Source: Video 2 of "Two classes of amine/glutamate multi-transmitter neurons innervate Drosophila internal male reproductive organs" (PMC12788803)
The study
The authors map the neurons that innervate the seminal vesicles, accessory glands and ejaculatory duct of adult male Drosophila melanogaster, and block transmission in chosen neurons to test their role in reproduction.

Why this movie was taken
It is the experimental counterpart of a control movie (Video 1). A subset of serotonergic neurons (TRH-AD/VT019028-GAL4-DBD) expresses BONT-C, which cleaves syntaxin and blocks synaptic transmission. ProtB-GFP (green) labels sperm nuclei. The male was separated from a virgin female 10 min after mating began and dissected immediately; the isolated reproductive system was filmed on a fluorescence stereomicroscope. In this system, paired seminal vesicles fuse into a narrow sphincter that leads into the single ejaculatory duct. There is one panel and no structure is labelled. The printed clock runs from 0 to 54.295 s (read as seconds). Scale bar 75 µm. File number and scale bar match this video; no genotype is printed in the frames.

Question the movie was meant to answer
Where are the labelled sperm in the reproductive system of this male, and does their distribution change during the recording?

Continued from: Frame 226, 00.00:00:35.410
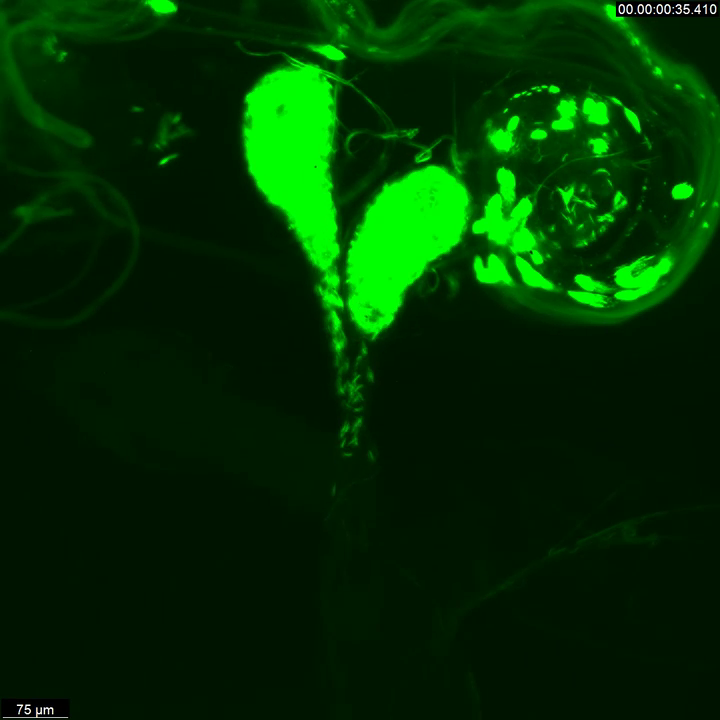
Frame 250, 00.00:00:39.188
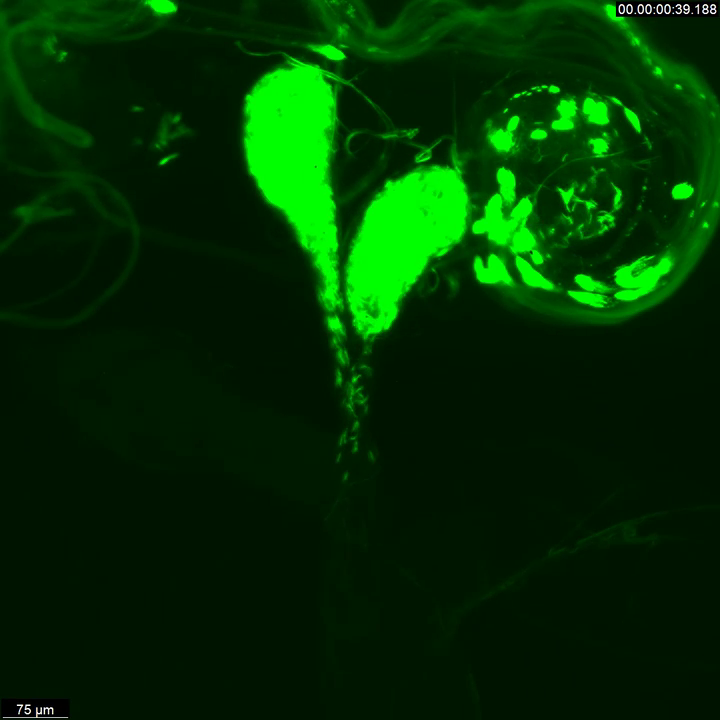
The lone sperm goes further toward the ejaculatory duct, vanishes briefly, then comes back. In the first second it advances another 13-15 µm at about the same speed, reaching the upper end of the faint duct outline some 50 µm beyond its neighbours. It then fades from view for about 1 s. A single nucleus, probably the same one, reappears slightly higher and nearer the midline and swims back at roughly 10 µm/s, ending 25-30 µm short of the furthest point. The sperm probably dipped out of focus as it turned inside the duct mouth, though an exchange of two sperm is possible. So the entrance can be reached by swimming, but arrival there does not lead to transfer. Because it came back, I leave weak drive and a closed exit further down equally open.

Behind it, another nucleus hooks and straightens, and the crossed clumps loosen into separate nuclei, while the one at the side stays fixed. Just inside the shorter vesicle's lower end, a star-shaped pocket opens over about 2 s and then partly fills, and a short file of nuclei again spans its neck. The upper pocket in the longer vesicle shrinks to almost nothing. Both vesicles remain full.

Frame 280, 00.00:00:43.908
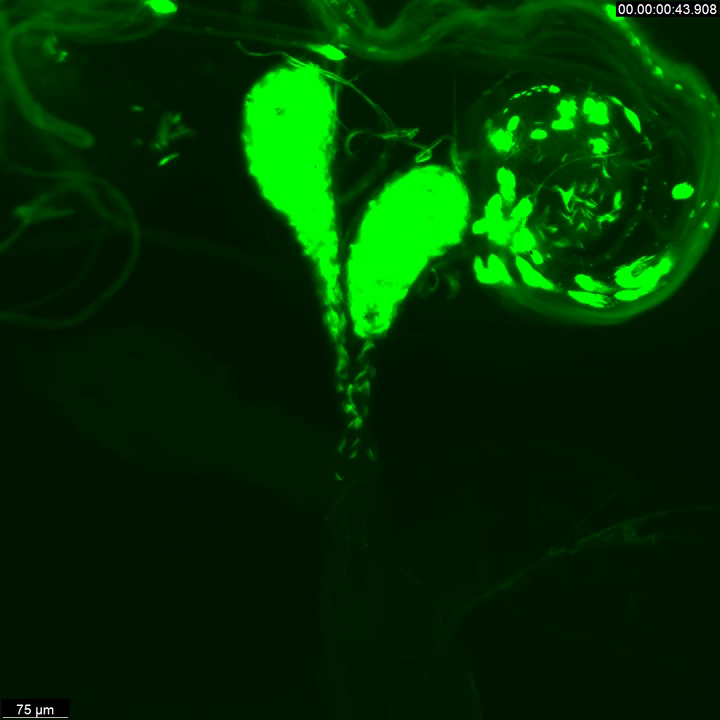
Sperm change places at the duct entrance, with no net emission. The nucleus that had come back continues up and rejoins the group near the junction within about 2 s. Another on the longer vesicle's side swims down about 20 µm, at roughly 5 µm/s, to take the lead, and its nucleus then begins to hook. Behind these few, the nuclei briefly form linked files and then bunch, leaving a sparse gap. One sperm leaving as its neighbour arrives again means individual swimming rather than a shared push.

In the shorter vesicle, the pocket at the lower end closes over about 1 s, the tip squares off and broadens, and then a ring-like pocket reopens at nearly the same place. Its return suggests a local arrangement, perhaps heads turning around a core of unlabelled tails where the vesicle narrows, so a dark pocket need not mean lost sperm. A broader, fuller tip is the opposite of emptying, and no surge enters the neck.

A dark pocket also reopens in the upper part of the longer vesicle, while both vesicles remain full. The duct holds no clear sperm, which leaves weak drive and a closed sphincter unresolved.

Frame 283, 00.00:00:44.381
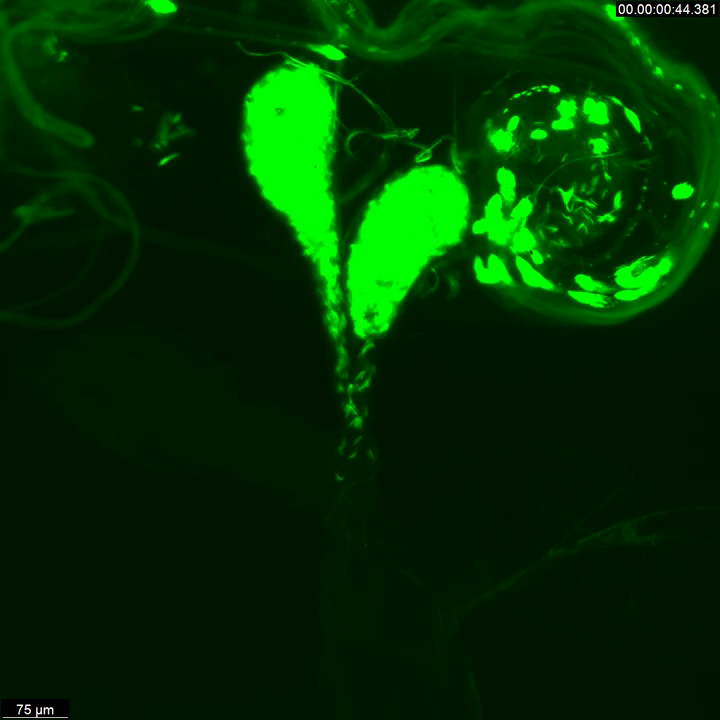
The sperm only jostle in place over this half second, and none enter the ejaculatory duct. Inside the shorter vesicle's lower end, the pocket keeps its position but changes from a ring to an irregular star as nuclei around it shift. The ring and the star seen earlier are therefore probably passing shapes of one recurrent gap. Its location still fits a local core of unlabelled tails, but the ring shape is weak evidence that heads circle around it.

Nuclei in the outlets and testis core turn slightly without travelling, and the foremost curled nucleus stays just above the duct. Small, unshared turns at separate sites are what individual tail beating would produce, while the steady vesicle outlines and the still-sparse neck give no sign of an expelling squeeze. So brief an interval cannot tell weak drive from a closed sphincter.

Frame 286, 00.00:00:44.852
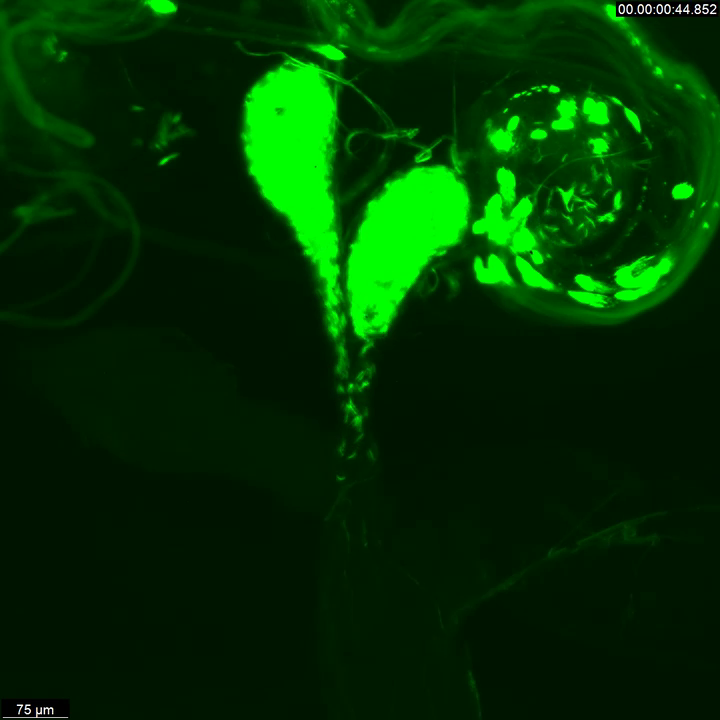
The stored sperm barely rearrange over this half second, and none are emitted. The pocket inside the shorter vesicle's lower end keeps its place and its irregular shape, with only slight shifts among the nuclei around it. A loose core of unlabelled tails would do this, although too few sperm simply being in focus there is also possible.

A thin file still spans the neck, and the nuclei near the junction shift by less than a nuclear length. The foremost one keeps swinging round, so that it now lies across the lumen instead of along it, and does not advance. This is the same hooking at the duct entrance that earlier sperm showed before heading back. With both vesicle outlines unchanged, I see no expelling squeeze.

Faint threads in the duct reappear together with sharper detail in the side branch, so this is an imaging change rather than sperm arriving; no sperm crossed the gap above them. Weak drive and a closed sphincter remain equally possible.

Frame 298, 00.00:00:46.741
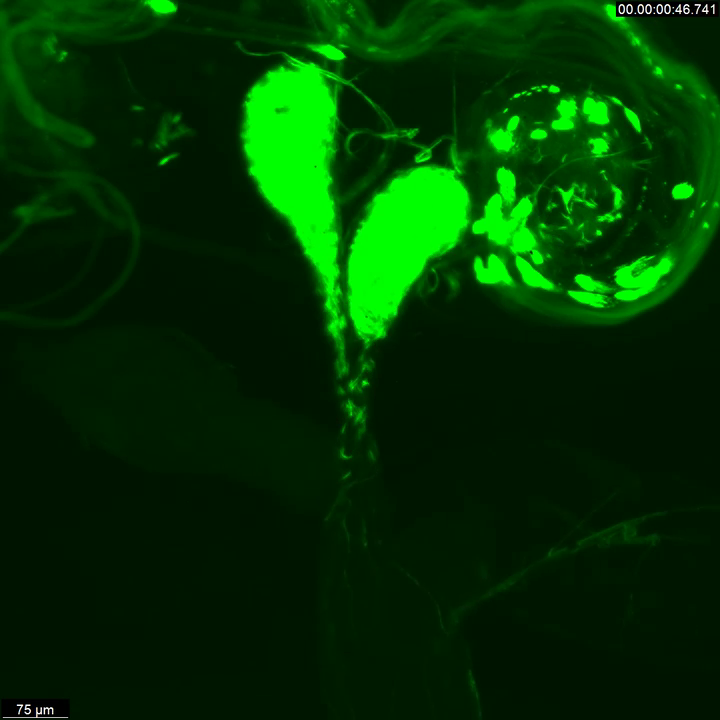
Sperm in the shorter vesicle close the pocket near its outlet, but they do so by rearranging within the store and none are released. Over nearly 2 s the dark gap shrinks step by step to small specks and is then covered by nuclei, leaving a frayed, rounder tip, while the vesicle body keeps its outline and the neck carries no more than a thin file. This gradual filling fits heads sliding over the gap as their tails beat; a squeeze strong enough to expel sperm should also have filled the neck. Any core of tails there is loose, or regularly covered by heads.

Near the junction, the foremost nucleus finishes its turn: it tilts from lying across the lumen to pointing obliquely back, away from the duct. A second nucleus behind it bends into an L. Neither makes a net advance. In the longer vesicle the upper pocket widens into a short slit, and nuclei in the testis core gather into linked chains, so movement continues at separate sites. The threads in the duct sharpen in place, so they are not arriving sperm.

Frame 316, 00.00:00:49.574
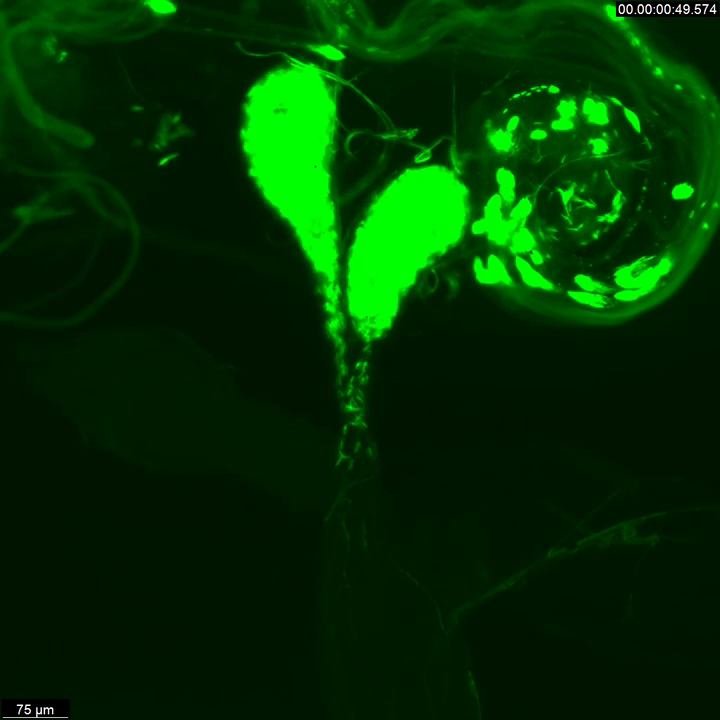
The sperm nearest the ejaculatory duct, having turned round, now swims back to the group. The single foremost nucleus can be followed as it straightens, points up the lumen and withdraws about 10-15 µm at roughly 5 µm/s until it lies beside the leading group, whose nuclei meet end to end in open loops. It therefore rejoined its neighbours rather than entering the duct, where no labelled sperm appear. The nucleus against the wall stays fixed throughout, so the lumen around it did not visibly contract.

Upstream, the shorter vesicle's tip stays mostly filled for about a second, then loosens into small gaps at its very end, while crossed clumps below its sparse neck separate into distinct needles. A new thin patch opens in the longer vesicle's lower taper, away from its upper slit. Both vesicles stay full and keep their outlines. Scattered, unsynchronised rearrangements fit beating tails better than a squeeze, and show that sperm motility alone does not empty the stores over this interval.

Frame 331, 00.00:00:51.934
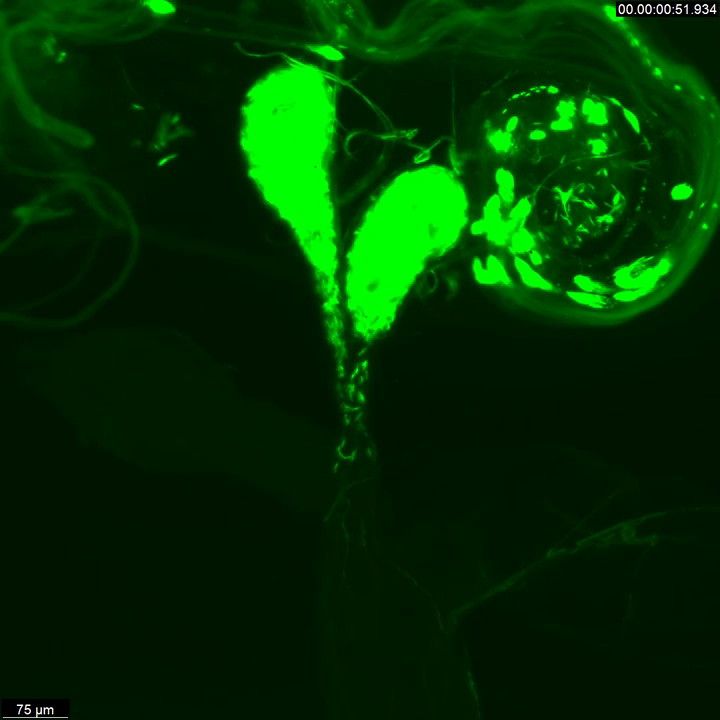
The stored sperm keep mixing, and none are emitted. In the shorter vesicle a dark speck appears after about 1.5 s, well above the tip, and grows into a distinct pocket, with smaller gaps along the vesicle's inner lower side. Heads are probably parting there around unlabelled tails. This site lies upstream of the recurrent gap, so my idea of a lasting arrangement specific to the outlet looks too narrow: gaps can open at more than one place in the packed mass.

A short slanted file of nuclei links the tip to the neck late in the interval, but no surge follows. The foremost nuclei change from open loops to a cup-shaped curve with almost no net advance, and the duct stays empty of clear sperm.

Needles in the testis core separate at the same time, and the longer vesicle's upper slit broadens. Sharper imaging may add to this, but the staggered timing favours real sperm movement. Both vesicles remain full, so this motility still does not replace whatever drive normally empties them.

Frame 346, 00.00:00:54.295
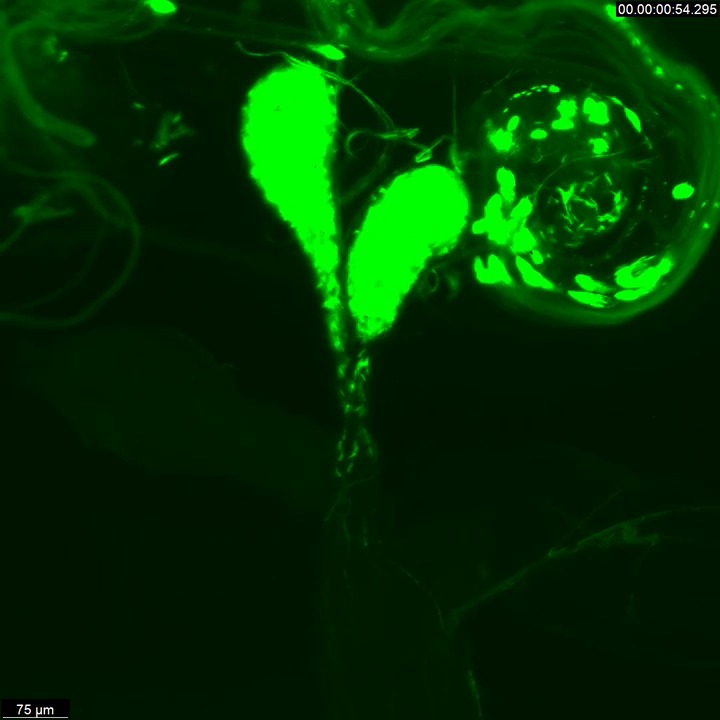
The sperm end the recording packed in both vesicles, with only stragglers near the junction. The shorter vesicle's new pocket breaks into specks within about a second and then fills, while its outline and sparse neck barely change. The longer vesicle's upper slit shrinks too. A small jolt of the whole preparation and slightly softer detail late on may exaggerate the closure, but heads sliding over loose gaps remain the likeliest cause. The foremost nuclei shift from a cup into short lengthwise files, ending only about 5 µm further on, within their earlier back-and-forth range and short of where the lone nucleus began. The duct still holds no clear sperm.

Absent flow during filming is weak evidence of a block, because dissection probably cut commands from the central nervous system and emission might have stopped anyway. The stronger evidence is the nearly empty duct after mating began: the companion control male, also interrupted mid-mating, has several dozen nuclei along his duct although his vesicles look just as full. This fits a need for serotonergic output, from one male of each kind. Isolated organs in the companion calcium recordings still show spontaneous muscle activity, but no clear wall movement shows here, and weak drive versus a closed sphincter stays unresolved.

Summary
Sperm mature in the testis and are stored in the paired seminal vesicles. In mating, vesicle muscle is thought to push them through the sphincter into the ejaculatory duct. BONT-C should stop the chosen serotonergic neurons from signalling to that pathway. In this male, ProtB-GFP nuclei fill both vesicles from 0 to 54.3 s, thin out through the two outlets, and end as stragglers near the presumed duct entrance.

The sperm keep swimming without being emitted. From 2.8 to 9 s the foremost nucleus withdraws about 17 µm while a file beside it advances as far. Sperm reaching the lower end of the junction repeatedly hook, turn round and go back (12.3-21.2, 27.9-31.6, 43.9-49.6 s). One goes further, at about 20 µm/s, to the duct mouth (34-36.5 s), and a nucleus, probably the same one, returns by 39.2 s. One nucleus against the wall stays fixed from about 15 s to the end, and the vesicle bodies keep their outlines, so these are individual movements rather than a shared flow or an obvious squeeze. Gaps open and close inside the vesicles (15.6, 43.9, 54.3 s). Changes in the duct's faint outline affect other faint tissue at once and are imaging effects.

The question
The labelled sperm lie in both vesicles and their outlets, with a few near the junction, and in the presumed testis. The ejaculatory duct has no clear sperm beyond its entrance. Their distribution changes locally but not overall: frames at 0, 15.6, 30.7, 44.4 and 54.3 s show full vesicles and a trail that ends no further on than it began. This answers where the sperm are and whether they shift fairly clearly, although saturation could hide small losses and very dim sperm in the duct could be missed. In the companion control male the vesicles look just as full but several dozen nuclei lie along the duct, so the duct, not the vesicles, shows the difference. That supports a need for serotonergic output, but one male of each kind cannot exclude earlier transfer or effects of dissection, and weak drive cannot be told from a closed sphincter.

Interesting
1. Sperm turn back at the duct entrance (12.3-21.2, 30.7-31.6, 43.9-49.6 s), moving along their own length. I am confident of the turns, less of their cause: a closed or narrow exit, anchored tails, or normal swimming without flow. Label heads and tails in two markers, image in three dimensions, and compare with control males at the same place.

2. Loose nuclei in the testis core rearrange while bundles around them stay still (15.6, 30.7, 44.4, 54.3 s). Other work reports slow sperm swimming in the posterior testis (PMC10786823), so some sperm are probably motile before storage. I am fairly sure of the movement; changing sharpness contributes. Film at fixed focus and compare sperm with immotile tails.

3. Dark gaps recur in the packed vesicles, sometimes ring-like (10.9, 43.9, 44.4 s), although in other work heads mostly stop moving in the vesicle while tails beat (PMC10786823). They could be cores of unlabelled tails around which heads gather. Confidence is low to moderate; local focus or weak wall tone could mimic them. Label tails and nuclei together with muscle calcium.

